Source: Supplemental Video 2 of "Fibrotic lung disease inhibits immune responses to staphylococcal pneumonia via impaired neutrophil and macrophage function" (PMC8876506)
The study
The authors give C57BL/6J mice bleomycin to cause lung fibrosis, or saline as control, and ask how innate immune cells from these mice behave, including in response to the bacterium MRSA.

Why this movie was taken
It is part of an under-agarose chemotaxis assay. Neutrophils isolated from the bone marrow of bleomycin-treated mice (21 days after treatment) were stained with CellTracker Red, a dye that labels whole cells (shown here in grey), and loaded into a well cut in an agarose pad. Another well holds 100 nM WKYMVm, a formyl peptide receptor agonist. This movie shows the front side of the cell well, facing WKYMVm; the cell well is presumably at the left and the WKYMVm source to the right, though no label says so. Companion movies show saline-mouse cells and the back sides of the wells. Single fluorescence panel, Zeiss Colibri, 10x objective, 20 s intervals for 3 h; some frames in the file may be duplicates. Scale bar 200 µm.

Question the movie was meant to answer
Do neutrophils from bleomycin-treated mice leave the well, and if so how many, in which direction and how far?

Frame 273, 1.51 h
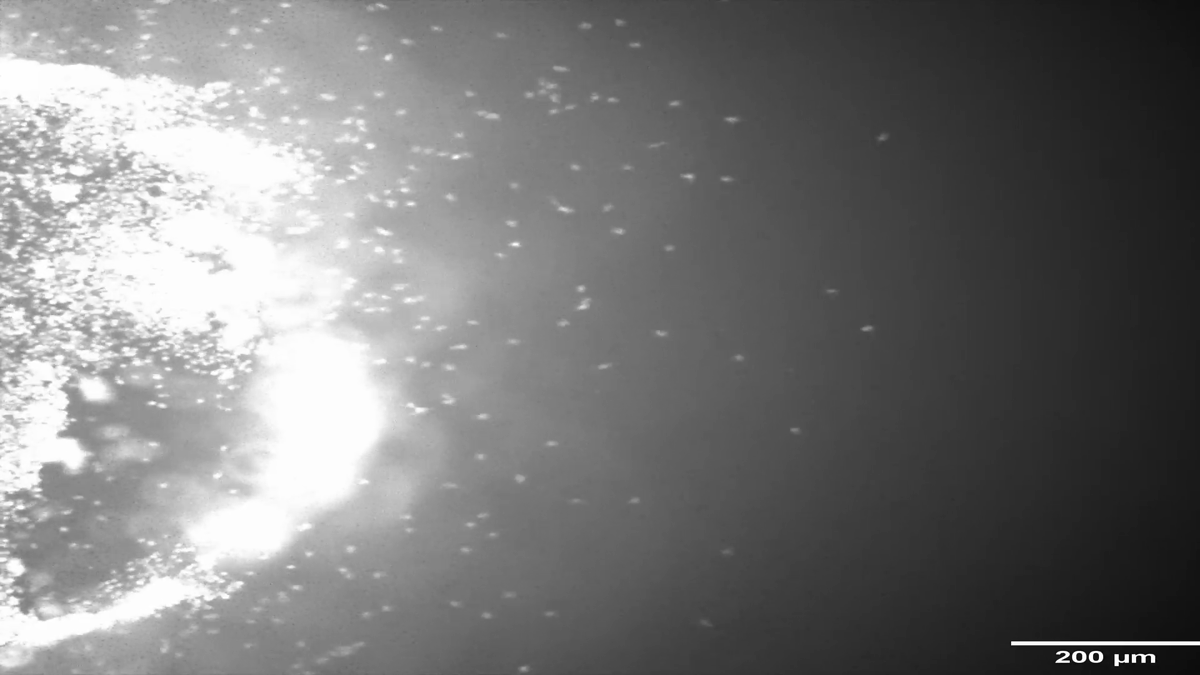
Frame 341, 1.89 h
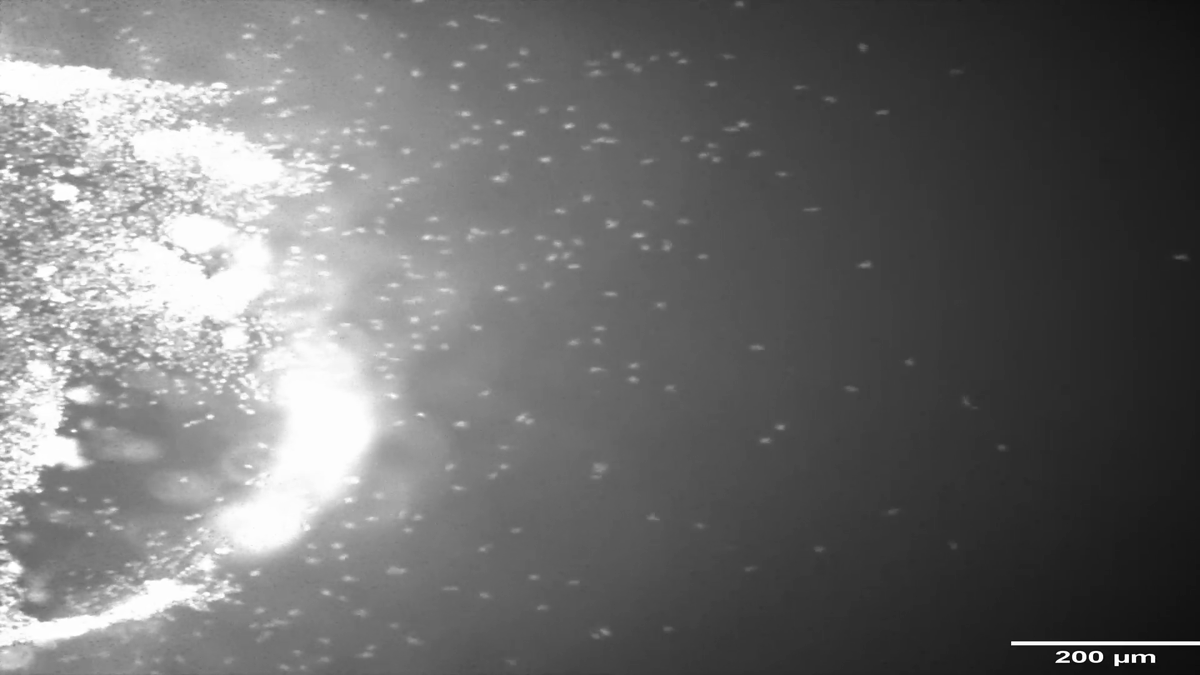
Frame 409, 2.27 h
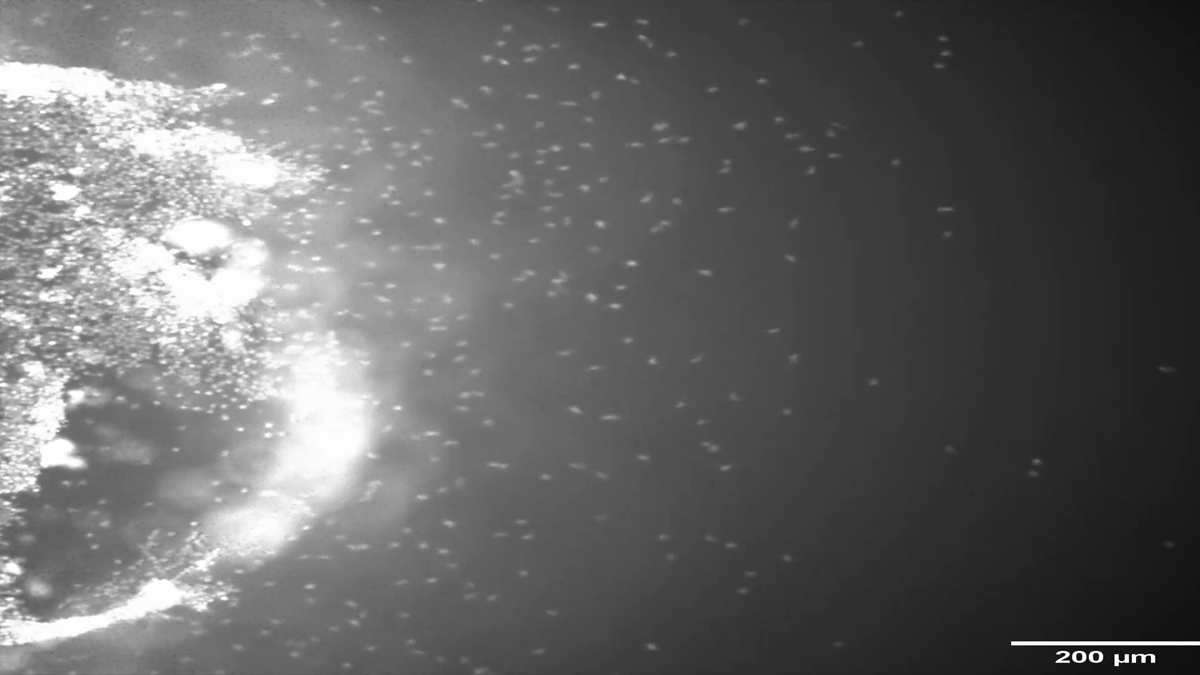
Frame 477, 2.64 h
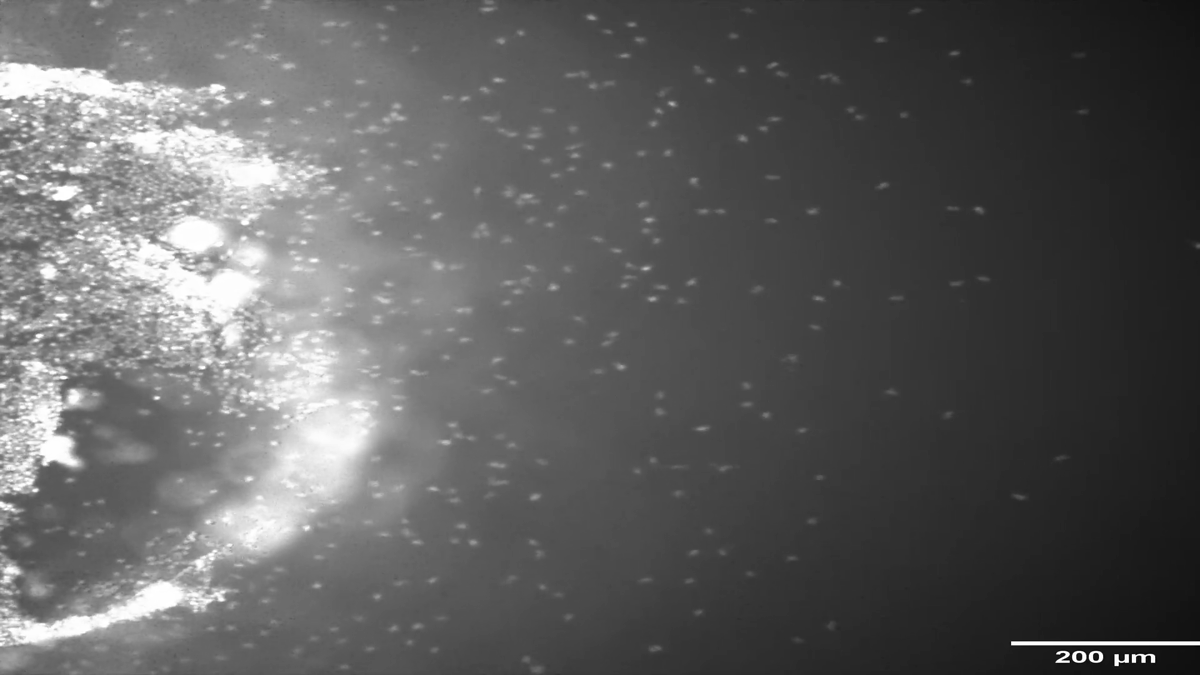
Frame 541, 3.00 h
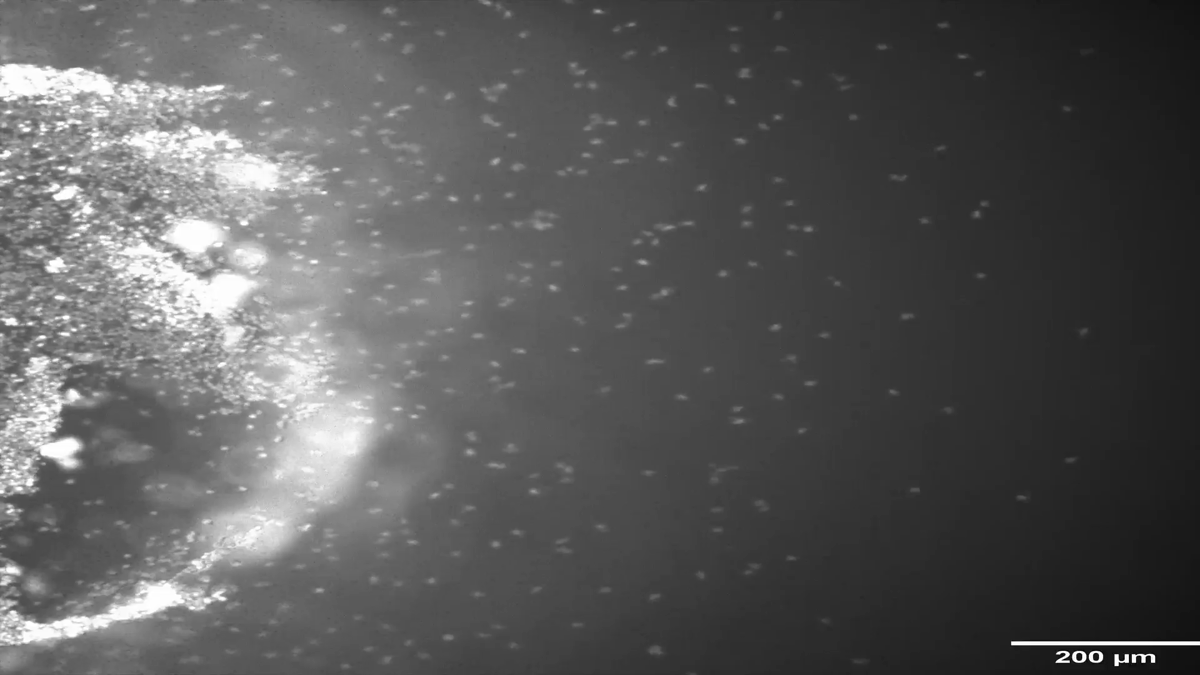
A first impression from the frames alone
Emigrants lose motility together wherever they are, which looks like a shared clock or signal rather than local arrest. Seen (measured in the notes): speed falls from 13-14 to about 3 µm per minute between 1.5 and 3 h, outward drift falls almost to zero, and flank cells near the well slow as much as the outer ones. Recent and early emigrants therefore seem affected together. Known: neutrophils desensitise and internalise formyl peptide receptors, and GRK2-dependent desensitisation is known to limit neutrophil swarming. Inference: the saline field reportedly has more emigrants and slows sooner, so the crowd may deplete WKYMVm or make its own stop signal, giving density-dependent shutdown. Gradient run-down, fatigue and light damage remain possible.

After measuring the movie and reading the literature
Migrating neutrophils all run down within three hours
In one movie of white blood cells crawling out of a well toward a bacterial-type signal, average speed falls to about a quarter between 1.5 and 3 hours both near the well and far from it, and the same happens in one healthy-mouse movie, but whether the cells, the signal, the crowd or the lamp is responsible was not tested.

The cause of this slowdown was not tested: there is no late addition of fresh cells or agonist, no graded loading, no reduced light, and one well per condition. What follows is therefore a description and a narrowing.

Neutrophils leaving the bleomycin-mouse well do lose motility. After correcting the squeezed image and tracking emigrants, mean speed is 13.0 µm/min at 1.5 h (215 tracks) and 3.2 at 2.83 h (295 tracks), and outward drift almost vanishes. Speed falls four- to five-fold in 4 of 4 distance bands. Jitter, fading and repeated frames do not explain it.

"Together" needs narrowing. Individual last movements in 47 continuous tracks spread over most of an hour, and at the end about 40% of instants still exceed 3 µm/min. Clock time matters: fresh emigrants, measured after the same outward crossing, slow from 13.9 (n26) to 4.5 µm/min (n6), overlapping older emigrants. Time outside also seems to matter: at the crossing itself fresh cells are faster than cells out 20-40 min at about 2 h (14.1 vs 10.2, n23 and n24), and a regression gives time outside its own slope, larger than the clock's in saline. Selection of fast leavers inflates that slope but does not remove it. So a shared clock is part of the account, not all of it.

The saline front repeats the loss, so it is not specific to bleomycin cells in these two movies. It slows about 0.3 h earlier with twice the movers, the hint behind a crowd signal. Saline speed also falls somewhat with neighbours at 1.83-2.17 h, and about 15 sparse back-side cells do not slow significantly. Against a crowd signal, neighbours make no difference in the main movie, saline cells simply emigrate earlier, and back-side cells see less agonist. I cannot separate these.

Cumulative receptor desensitisation or gradient run-down would give both a clock and a time-outside term, and moving cells lose directional bias; but in saline the bias is flat from 1.33 to 2.0 h while speed halves, so this stays an inference at about 50%. Light or medium damage remains open.

The source paper shows endpoints and whole-run speeds only. Elsewhere the behaviour is known: neutrophil track length in fMLP gradients falls with time over 3 h in every gel tested, agarose included. GRK2 is reported to affect formyl receptors little.

Verdict: a real run-down, correctly seen, repeated in 1 of 5 other movies; shared clock partly supported; crowd signal unproven.

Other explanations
1) Density-dependent shutdown or soluble stop signal (first reader), about 10%; needed test (graded loading) not possible. For: saline has about twice the movers (peak 269 vs 134) and slows earlier, 80/50/30% of peak at 1.57/2.02/2.36 h vs 1.86/2.29/2.71 h; sparse saline back side is faster than saline front in the same near-well zone at 2.56 h, 5.4 [3.3-7.7] n15 vs 2.6 [1.9-3.3] n61; in saline at 1.83-2.17 h speed falls with neighbours, 8.3, 6.8, 5.8 µm/min for 1-2, 3-5, 6+. Against: in the main movie no neighbour effect at 2.5-2.8 h (4.8, 4.5, 4.6, 4.7 for 0, 1-2, 3-5, 6+; the 0 bin is 10 observations), nor in saline at that time (2.0, 2.2, 2.2) (observations, not cells); saline also emigrates earlier (60 µm crossings peak 0.58-0.83 h vs 1.33-1.58 h), so density is confounded with onset; the back side also sees less agonist. 2) Light, dye, heat damage or medium exhaustion, about 20%: fits a clock; a 0.3 h difference between two wells and still-moving back-side cells are only weak evidence against it, and equal light dose is assumed. 3) Arrest mainly by time since exit, about 17%: supported by (a) and (b) above, especially in saline; against it, fresh emigrants also slow with clock. 4) Tracking, focus or fading artefact, about 3%.

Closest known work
PMC8589351 (opened): nearest. Neutrophils in fMLP gradients in agarose, collagen and fibrin gels, track length per 30 min over 3 h: it diminishes with time in all gels and the number of moving cells falls. Left as new here: under-agarose mouse cells toward WKYMVm, per-distance bands and clock-versus-time-outside analysis, in 2 movies. PMC5460230 (opened): under-agarose formyl peptide, 10-20 µm/min; cells slow down and accumulate at high bound peptide, a spatial arrest. PMC9038224 (opened), review: GRK2 desensitises LTB4R1 and CXCR2 to stop swarms, with only minor impact on FPRs, so the first reader's GRK2 parallel does not transfer directly; it also describes ROS-TRPM2 driven FPR1 internalisation and arrest in gradients. PMC3610682 (abstract only): formyl receptor desensitisation is reached after a short active period.

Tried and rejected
Edge-born age table at first seemed to refute the finding: 12.4 (n19) vs 4.8 µm/min (n18) at 2.25-2.5 h. It selects fast young cells; post-crossing speeds overlap, but at-crossing speeds still favour fresh cells, so the age effect is kept as unresolved rather than rejected. My first wording, "clock-dominated", was dropped because saline's age slope exceeds its clock slope. Video 3 first pass was swamped by static specks (median near 0) and redone with moving tracks only, which selects movers. Early saline counts include faint false spots, so movers were used. Checks: no usable result.

